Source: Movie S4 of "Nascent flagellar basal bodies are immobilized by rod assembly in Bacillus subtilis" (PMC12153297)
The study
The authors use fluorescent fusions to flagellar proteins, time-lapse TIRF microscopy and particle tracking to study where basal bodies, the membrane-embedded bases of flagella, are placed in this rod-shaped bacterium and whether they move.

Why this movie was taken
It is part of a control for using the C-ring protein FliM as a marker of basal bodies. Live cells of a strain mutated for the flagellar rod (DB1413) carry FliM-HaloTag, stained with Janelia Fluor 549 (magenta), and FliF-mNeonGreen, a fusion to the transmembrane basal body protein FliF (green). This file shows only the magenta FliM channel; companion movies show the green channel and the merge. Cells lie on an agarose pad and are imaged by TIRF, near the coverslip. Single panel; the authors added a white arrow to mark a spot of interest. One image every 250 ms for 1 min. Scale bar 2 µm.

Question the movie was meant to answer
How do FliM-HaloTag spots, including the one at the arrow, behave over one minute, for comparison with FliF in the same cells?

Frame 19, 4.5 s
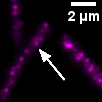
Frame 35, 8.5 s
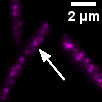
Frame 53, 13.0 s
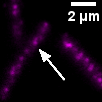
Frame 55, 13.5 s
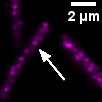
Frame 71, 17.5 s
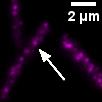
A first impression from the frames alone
A rod-mutant basal body shifts, pauses about 45 s, then leaves, apparently back toward its first site. Seen: the arrowed FliM peak moves about 0.13 µm inward by 8.5 s, stays there while other separate spots hold their places, and drops abruptly at 53-54 s. The notes report that FliF in the companion movie leaves in the same second and reappears near the starting place. Inference: movement between two preferred sites, with long dwell and short transit, fits better than slow free diffusion. The sites could be gaps in the wall's inner face, scaffold contacts or corral boundaries. What holds a complex without a complete rod is unexplained. This is one spot, and its final FliM position is too dim to localise.

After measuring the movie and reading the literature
Rodless flagellar base shifts, waits, shifts back
In a bacterium lacking the flagellar rod, one membrane-embedded flagellar base slid about a tenth of a micrometre sideways, sat nearly still for about 44 seconds, then moved back toward where it began within about two seconds, with two differently coloured proteins moving together.

A flagellar base without a rod has no obvious way to grip the cell wall. One such base, the arrowed spot, nevertheless held still for about 44 seconds. It is 1 of 22 positions fitted per colour, and it was chosen because it moves.

FliM marks its cytoplasmic ring; FliF, in the companion movie, its membrane ring. After removing shared stage drift of up to a pixel, both colours move between about 4 and 8 s, hold until about 53 s, and leave within about two seconds. The step is 90 nm in FliF and 162 nm in FliM, mostly across the cell; crowding makes its size uncertain.

The return rests mainly on FliF, which ends 19 nm from its start in the main fit and stays close under other backgrounds. FliM ends 33 nm away in the main fit, but only partway back under another background, and a simple single-spot fit does not bring it back. The first reader's main worry, a static base uncovered by bleaching, is unlikely: in FliM the first position is empty during the hold, and artificial spots placed there are detected. In FliF one fixed-site fit showed a small positive signal early on.

A second mobile base arriving at the same moment is not excluded. On return the spot lost about 45% of its brightness in both colours while neighbours kept 80% or more. It also gained relative brightness on the way out, so a change of depth at the cell's curved side is a plausible cause, but untested.

Simulated constant-rate diffusion, and 40 versions of one smooth corral, did not reproduce a tight hold plus two hops, using criteria set after seeing the track. A patchy or changing membrane fits as well as two fixed sites. One return cannot tell them apart.

Elsewhere the full pattern was not found (0 of 3 independent movies). One arrowed base in the induction movie goes out and back without a long hold; others move and stay or shift without return. Those strains can build at least part of the rod.

The paper uses this movie only to show FliM and FliF moving together, and plots percentages. Its model has the rod probing the wall, but it already lists rod-independent holding as a possibility. The strain is deleted from flgB to fliF, so proximal-rod probing cannot explain this hold. What is new is one timed example of hold, release and apparent return. What does the holding is unknown; long two-colour tracks of many rodless bases would decide whether fixed sites exist.

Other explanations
1. A static assembly uncovered by bleaching (the first reader's refutation test): FliM is clean against it, FliF mostly (free-mobile fit no positive signal; fixed-site fit up to +21 of about 110 early in the dwell, negative from frame 105). 4%.
2. A different mobile assembly reaches site 1 as the first leaves: needs coincidence in both dyes within about 2 s; the spot-specific loss to 0.54-0.57 favours it. 18%.
3. Drift, registration or rolling: drift is real but common and corrected; the arrowed step exceeds the 0.6-0.9 px neighbour wobble only modestly in FliF (1.1-1.3 px) and clearly in FliM (1.7-2.0 px); timing agrees in both. 3%.
4. Constant-rate free diffusion, or one smooth corral: not reproduced by simulation, with post-hoc criteria. 4%.
5. Patchy membrane or changing corral without discrete sites: fits everything seen. 40%, overlapping with the preferred account.
6. Crowding bias: changes the step size (90 versus 162 nm), but the shift is visible in drift-corrected averages.

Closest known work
PMC12153297 (opened, source): same particle; reports mobility and co-movement and discusses rod-independent immobilization and restricted diffusion; what is left is the timed hold, release and return of this one particle. PMC4627819 (opened; nearest other paper): in B. subtilis, BacE foci alternate movement with arrests of mostly 400-800 ms at places including basal bodies, most YFP-FliG foci are static and under 20% of FliM-CFP or YFP-BacF foci move considerably; different protein and time scale, no basal body revisits. PMC11236974 (abstract only): FlhF anchors nascent flagellar structures at a pole. PMC5057110 (abstract only): transient cages in mammalian membranes. The E. coli study cited by the source (reference 104) was not found by search; known only through the source's sentence.

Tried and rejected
Phase correlation failed, replaced by least-squares drift. Tested: drift, frame repeats, static spot at site 1, constant-rate diffusion, single-corral models. Single-spot local fits: FliF passes, FliM fails the return. Under a quadratic background FliM ends only partway back. The injection step failed in a check and was redone in a check, in FliM only. FliF two-source fits hit the -100 bound in part of the dwell, so they show absence of positive signal, not zero. Another FliF position (34,36) seemed to move in single-spot fits but only because the window takes in the arrowed spot. Backward tracking in S6 was lost beyond about frame 130 of the reversed movie and was used only for the final stop; S5 arrow 3 tracking jumped to another spot, so its stay rests on the kymograph. Corrected since the first draft: the outward leg does show relative brightening once bleaching of neighbours is considered, S1 does show a shift, and one smooth corral does not look the same.

